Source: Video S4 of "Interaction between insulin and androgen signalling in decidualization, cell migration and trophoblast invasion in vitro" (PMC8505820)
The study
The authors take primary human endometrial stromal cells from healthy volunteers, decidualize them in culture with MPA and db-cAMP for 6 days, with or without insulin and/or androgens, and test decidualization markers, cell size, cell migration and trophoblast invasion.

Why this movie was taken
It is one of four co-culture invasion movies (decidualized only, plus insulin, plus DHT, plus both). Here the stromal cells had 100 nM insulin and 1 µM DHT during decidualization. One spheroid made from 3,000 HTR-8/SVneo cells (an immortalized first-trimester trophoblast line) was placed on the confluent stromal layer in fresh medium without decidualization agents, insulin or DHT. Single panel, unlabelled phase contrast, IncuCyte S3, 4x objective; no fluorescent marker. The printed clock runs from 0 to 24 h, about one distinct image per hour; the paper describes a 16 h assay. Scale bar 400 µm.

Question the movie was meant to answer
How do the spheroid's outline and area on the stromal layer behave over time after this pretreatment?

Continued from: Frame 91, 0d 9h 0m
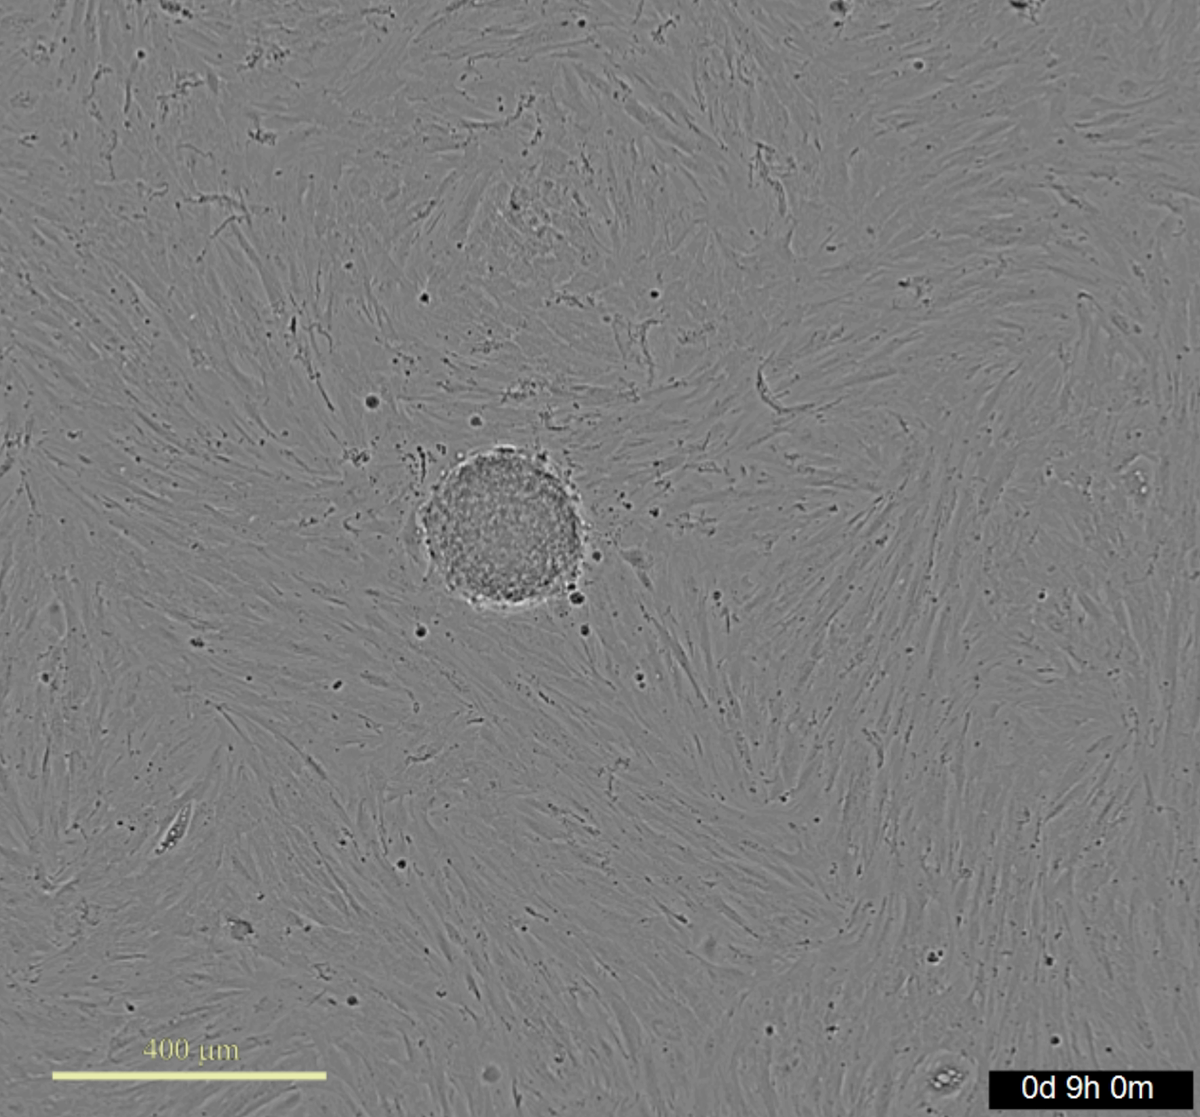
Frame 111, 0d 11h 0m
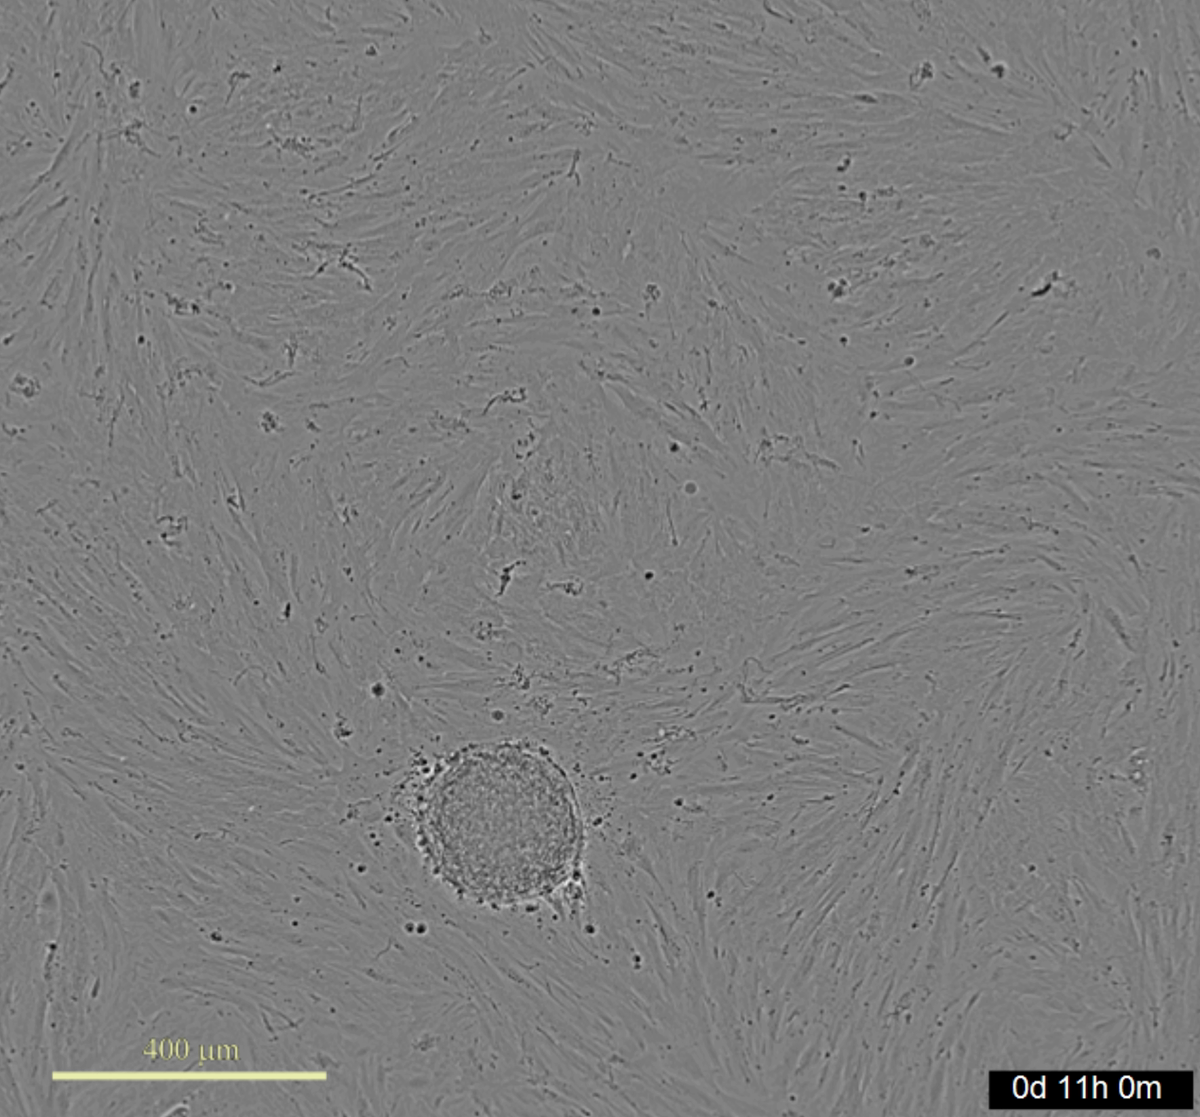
The trophoblast spheroid has probably begun local outgrowth at two points on its rim while its main mass stays cohesive. One hour changed little, but by 11 h a rough, lobed patch projects roughly 30–40 µm on one side. Nearly opposite, where the dark bodies had collected, a small tuft shows short radial streaks. Such streaks would fit surface trophoblasts gripping the stroma and pulling themselves outward, which strengthens the earlier hint of lamellae, though debris and blebbing cells could contribute to both patches.

The body is still about 240 µm across and stayed within about 10 µm of its place relative to stromal landmarks, so it looks anchored; the large jump is the whole field moving. Its continuous bright rim has given way to dark, knobbly cells, as flattening at the edge would produce, although focus could also dim the halo.

Stromal cells still press close around the spheroid, with no cleared zone. Their branching lines keep turning over widely, so they do not mark a response to the trophoblasts alone.

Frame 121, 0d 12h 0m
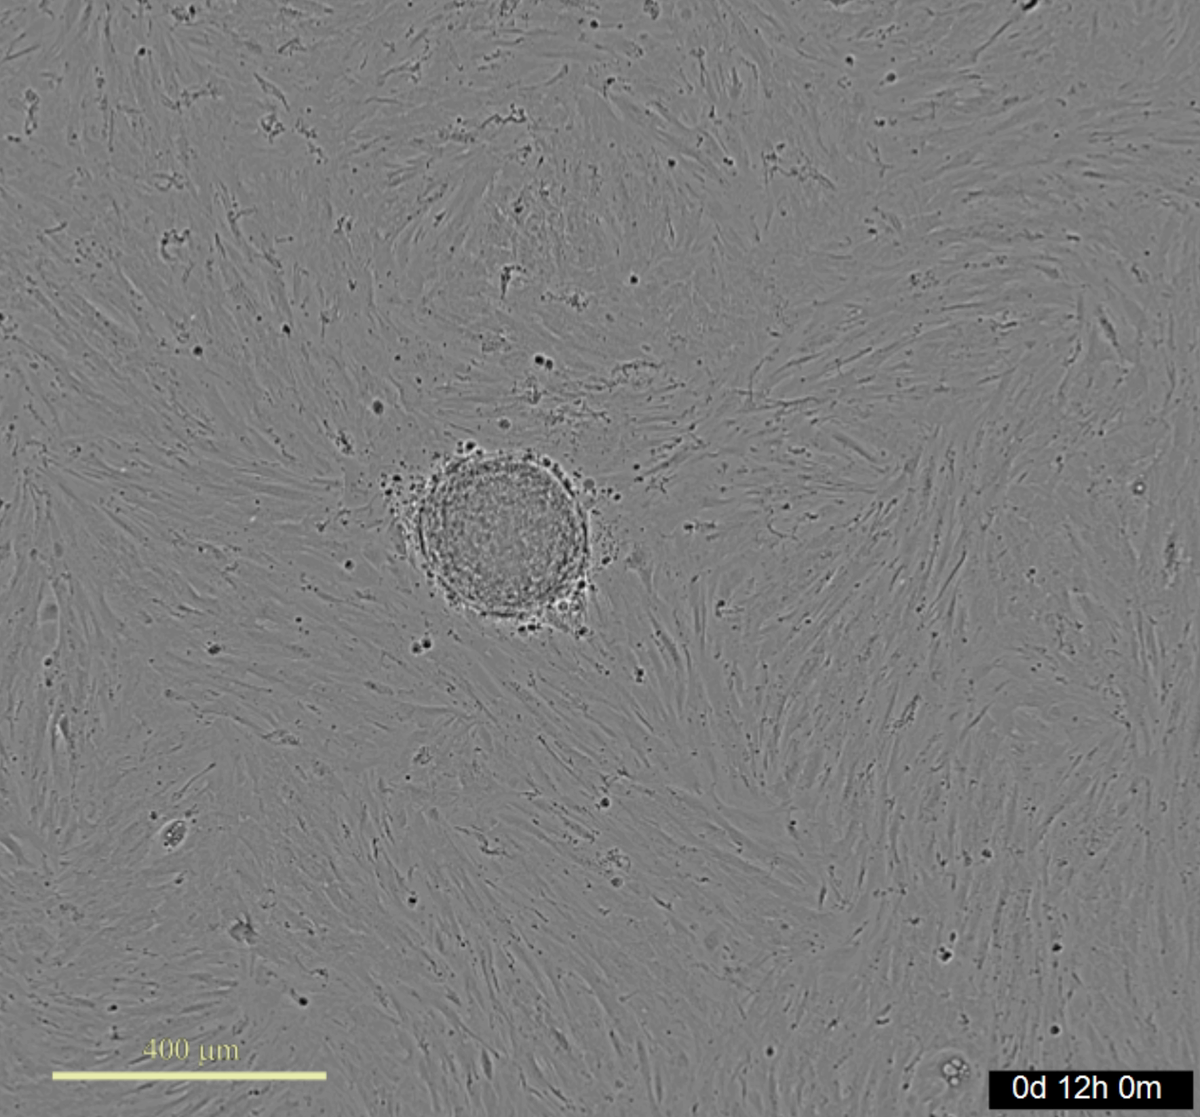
The trophoblasts are gaining ground around more of the spheroid, although its dense centre has not yet flattened. Counting the loose cells at its rim, the footprint has reached roughly 280–290 µm, about 1.4–1.5 times its early area, and about two-thirds of the margin now reaches more than 20 µm beyond its early position, against about half an hour ago. The tuft on one side has filled in from a few radial streaks to a wedge of small, bright-edged bodies, yet its tip reaches little farther. Nearly opposite, the lobed patch now runs into a thin fringe along the margin. Surface cells gathering behind short protrusions would look like this; blebbing cells or trapped debris may add to it.

The dense mass remains cohesive at about 245 µm and within roughly 10 µm of its place relative to stromal landmarks, so it still looks anchored. Its edge is again a sharp, nearly continuous line inside the fringe, so the core keeps its height and its neighbours while cells at its foot move out.

The pale cell nearby held its position, and the stroma remains closed, with no sign of cells moving aside.

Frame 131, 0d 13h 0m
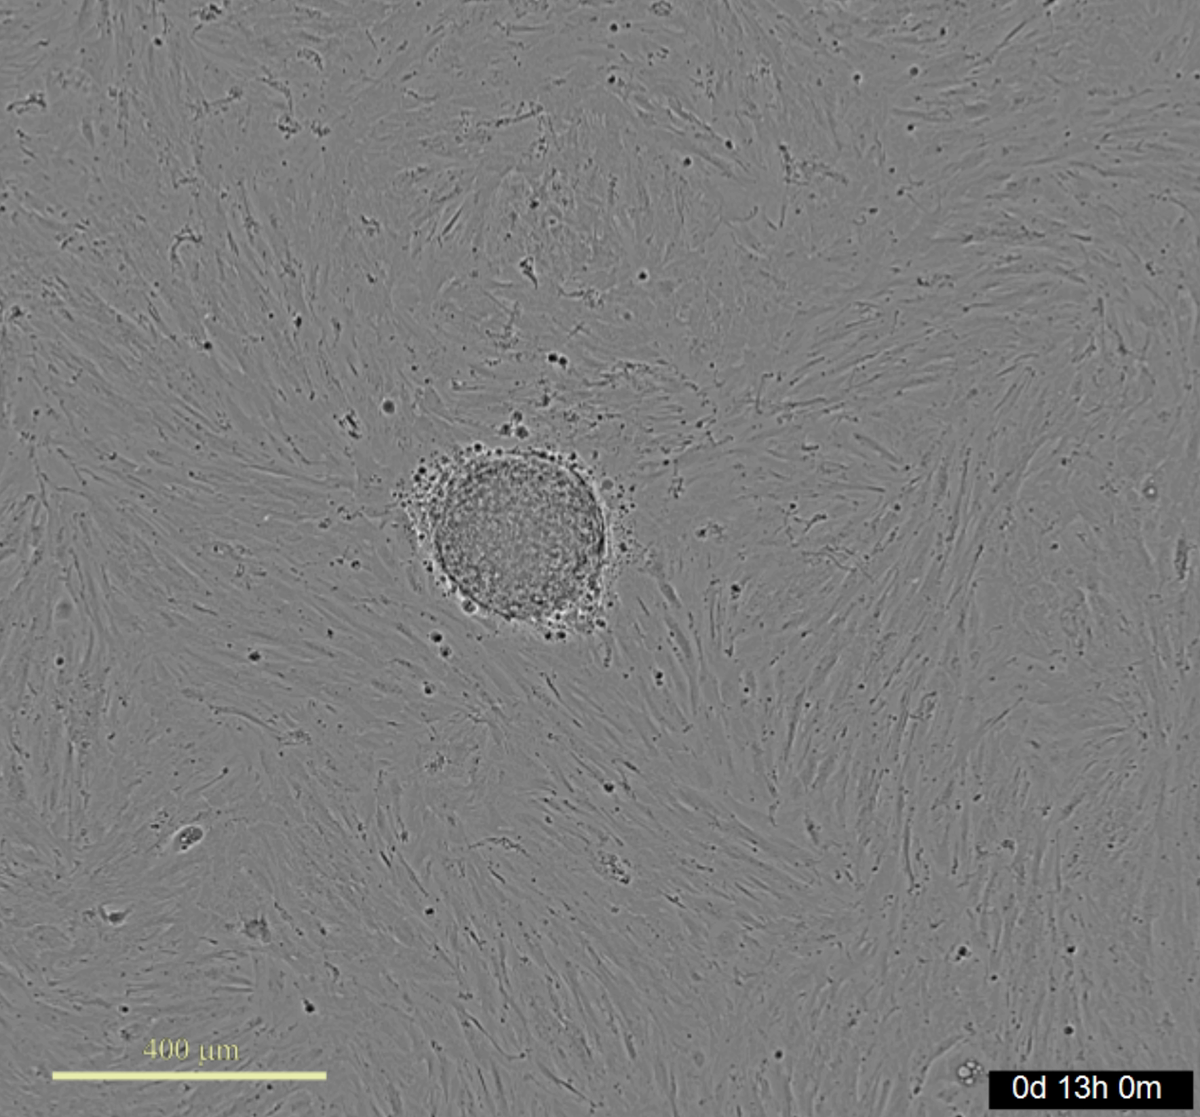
The trophoblasts are now moving out around nearly the whole rim, while the tall core widens only slightly. Counting the rim cells, the footprint is about 300 µm across, roughly 1.6 times its early area and up from about 1.4–1.5 times an hour ago; almost all of the margin has advanced by at least 10 µm. The lobed patch has filled in and broadened along the rim, its tip about 50–60 µm beyond the early edge. The opposite wedge has lost its sharp point and now looks like a rough cluster of round bodies, so outgrowth here is uneven and not led by one steadily advancing front.

Cells at the stromal contact loosening from their neighbours and gaining grip would produce this. Blebbing or shedding probably contributes, because small bodies have also increased along other parts of the rim and three now sit together just off it, where there was one.

The core, at about 250–255 µm, stayed within roughly 10 µm of its place relative to stromal landmarks, which supports firm attachment. The stroma remains closed beside both patches.

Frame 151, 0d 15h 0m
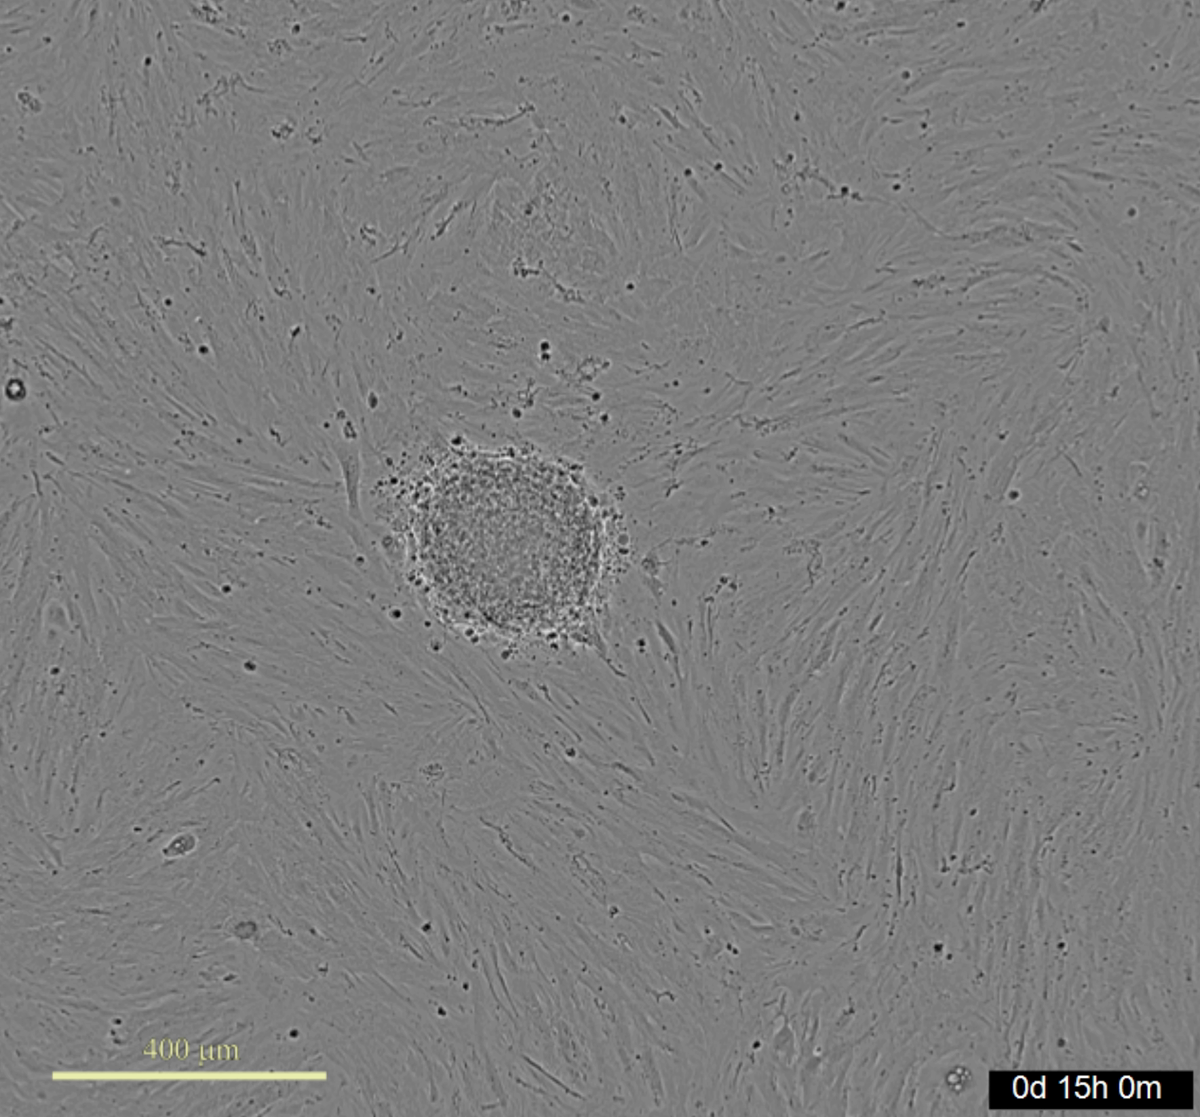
The trophoblasts are shifting from a spreading rim to flattening of the whole spheroid. The dense core widened from about 255 to 280 µm, mostly in the last hour, and its sharp dark boundary broke into the rough belt of small cells that now surrounds the whole margin. Including this belt, the footprint is about 320 µm across, some 1.8 times its early area, continuing the growth of the last few hours. Edge cells gaining stromal grip while loosening from their neighbours would do this; a focus change could blur the core's rim, but would not move the outer edge. The core stayed within about 10 µm of its place relative to stromal landmarks.

A dark, tapered process now runs about 50 µm from the former wedge, parallel to nearby stromal cells. It may be a trophoblast crawling along them, or a stromal cell narrowing and pulling back. Beside the opposite rim, a flat, pale cell narrowed into a spindle in the last hour; because it already lay in the layer, it is probably stromal. No gap has opened in the stroma.

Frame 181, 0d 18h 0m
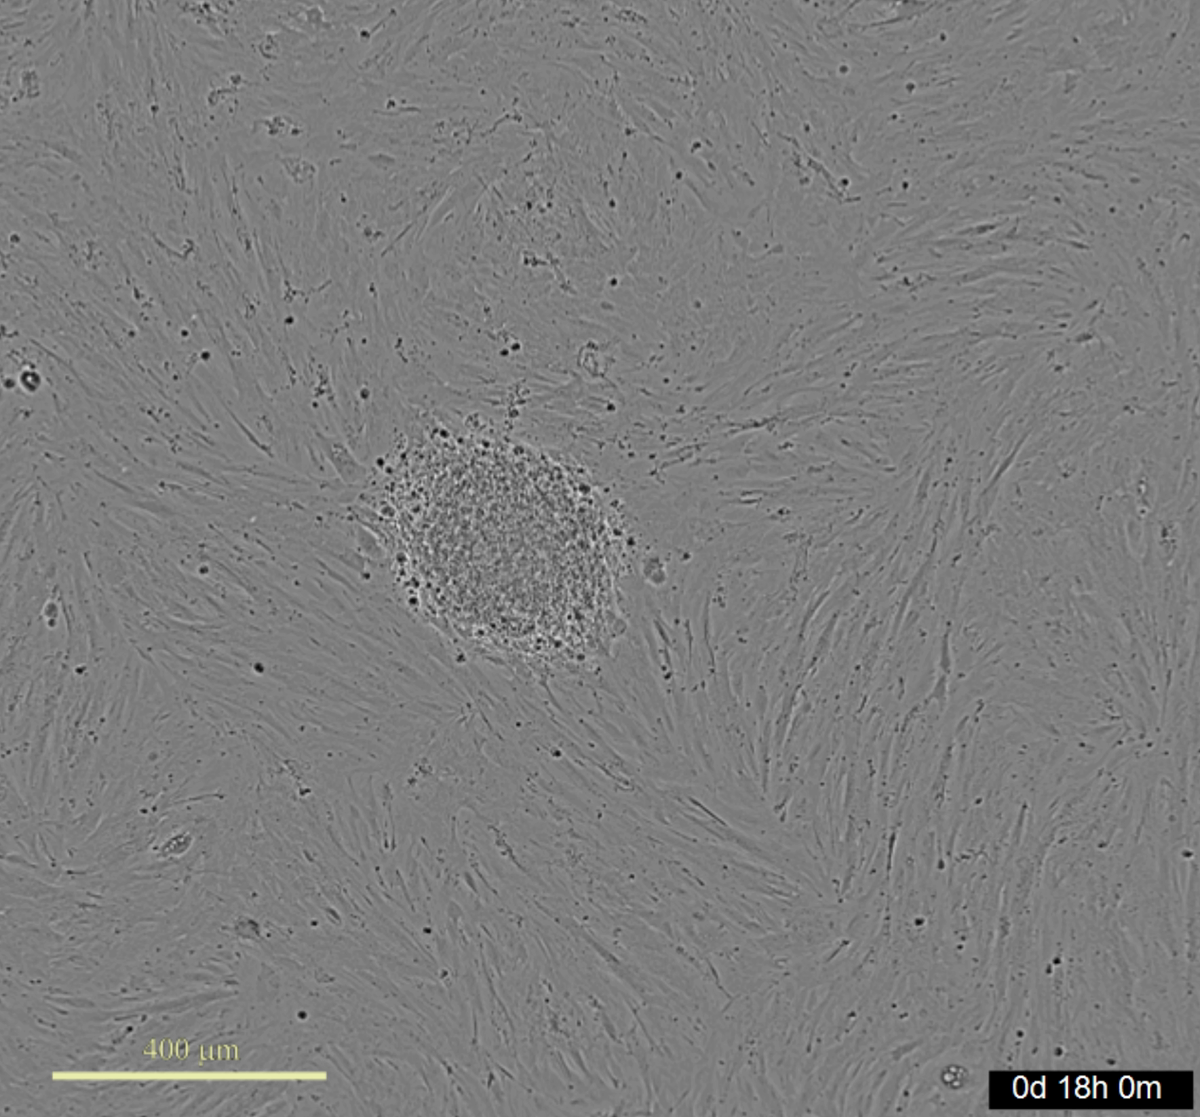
The trophoblasts are spreading over the stroma as a group, and the spheroid is losing height as they do. The widening seen at 15 h lasted: the whole footprint grew from about 320 to 350–355 µm, some 2.2 times its early area, gradually over three hours, as the core's sharp edge dissolved into the surrounding belt of cells. The stroma stayed sharp throughout, so focus alone is unlikely. Division could not add this much area so fast. Probably cell-cell adhesion is yielding to traction on the stroma, letting cells from the pile move into the contact layer.

The outline lengthened along the stromal bundles beside one flank: its long axis gained about 55 µm and its short axis only about 10, so aligned stroma may be guiding the spread. The dark process at one end shortened and was lost at a ragged, streaked fringe, so it was not a sustained crawling front. The spindle-shaped cell near the opposite rim spread again into a broad, vacuole-filled cell, as a stromal cell would. On another side, the pale pair that flattened early has drawn up into a dark, granular body before the margin reached it, by 17 h, probably rounding or dying.

The stroma shows no gap, but whether trophoblasts lie over or between its cells cannot be seen. A 16 h endpoint would capture this spreading only part-way.

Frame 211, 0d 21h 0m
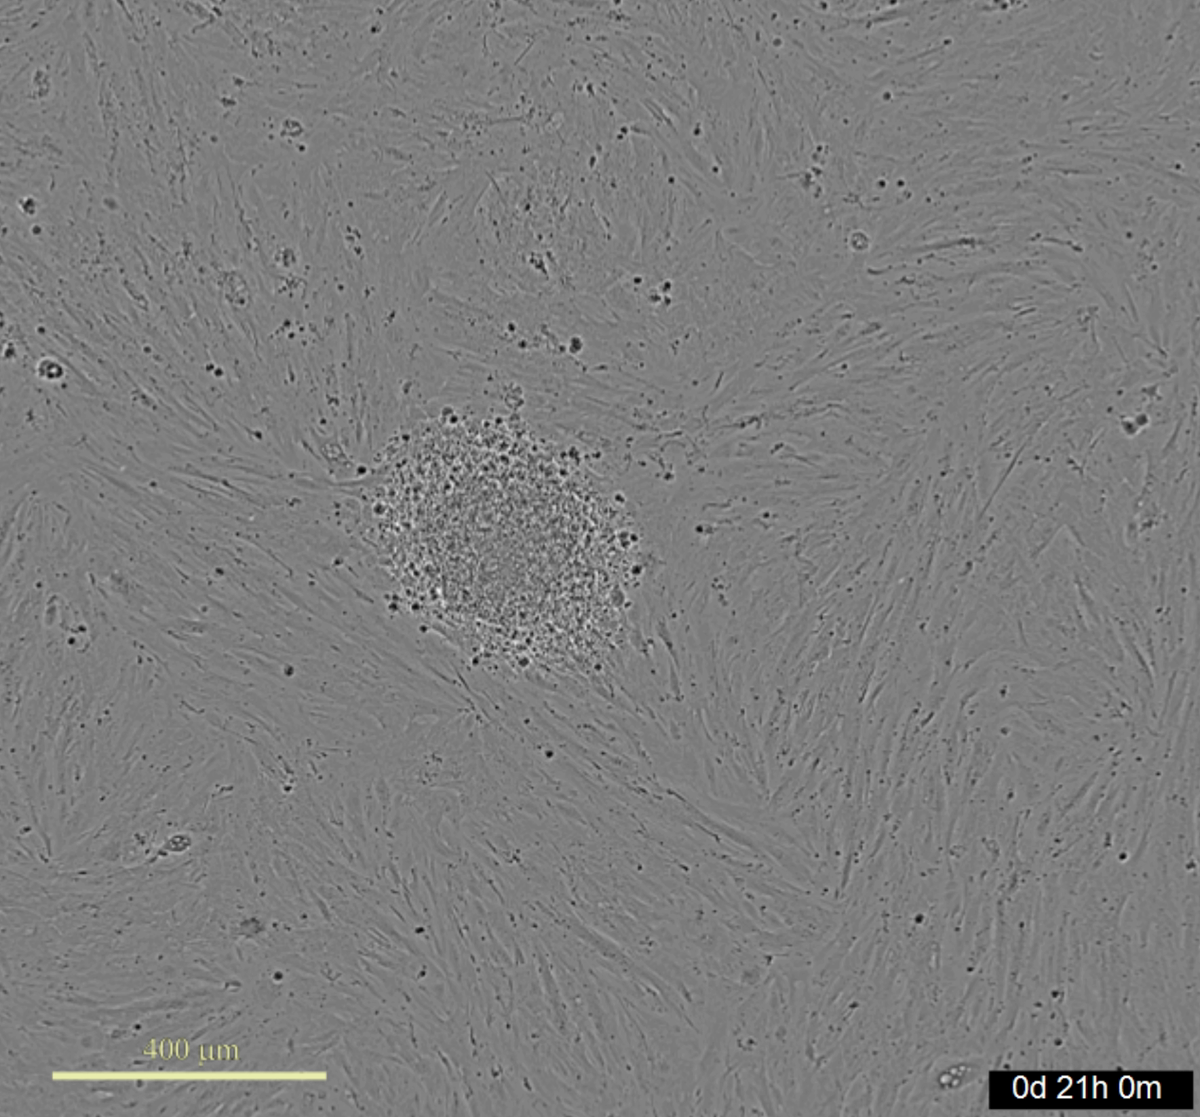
The trophoblasts are still spreading as a connected mass, but more slowly. The footprint gained roughly 20 µm in width, mostly by 20 h, against 30–35 µm in the previous three hours, while its centre stayed in place. The dark core is fading into an even, grainy texture, so cells are probably still sinking from the pile into the contact layer. As the pile lowers, fewer cells remain to feed the edge, which could explain the slowing, as could resistance from the stroma.

Granular cells filled the pale, ragged fringe at one end. The outline stays elongated, about 1.35 times longer than wide, with its long axis still parallel to the bundles along one flank, which keeps stromal guidance possible. The advancing margin met the dark, granular remains of the pale pair; only a faint remnant and a dark round body lie there now, which suggests it was already dying and was not simply overgrown. The vacuole-filled stromal cell near the opposite rim is still distinct just outside the margin.

Fine stromal processes run into the margin beside it, perhaps pulled by trophoblast traction. More round bodies dot the stroma, but no clearing has opened.

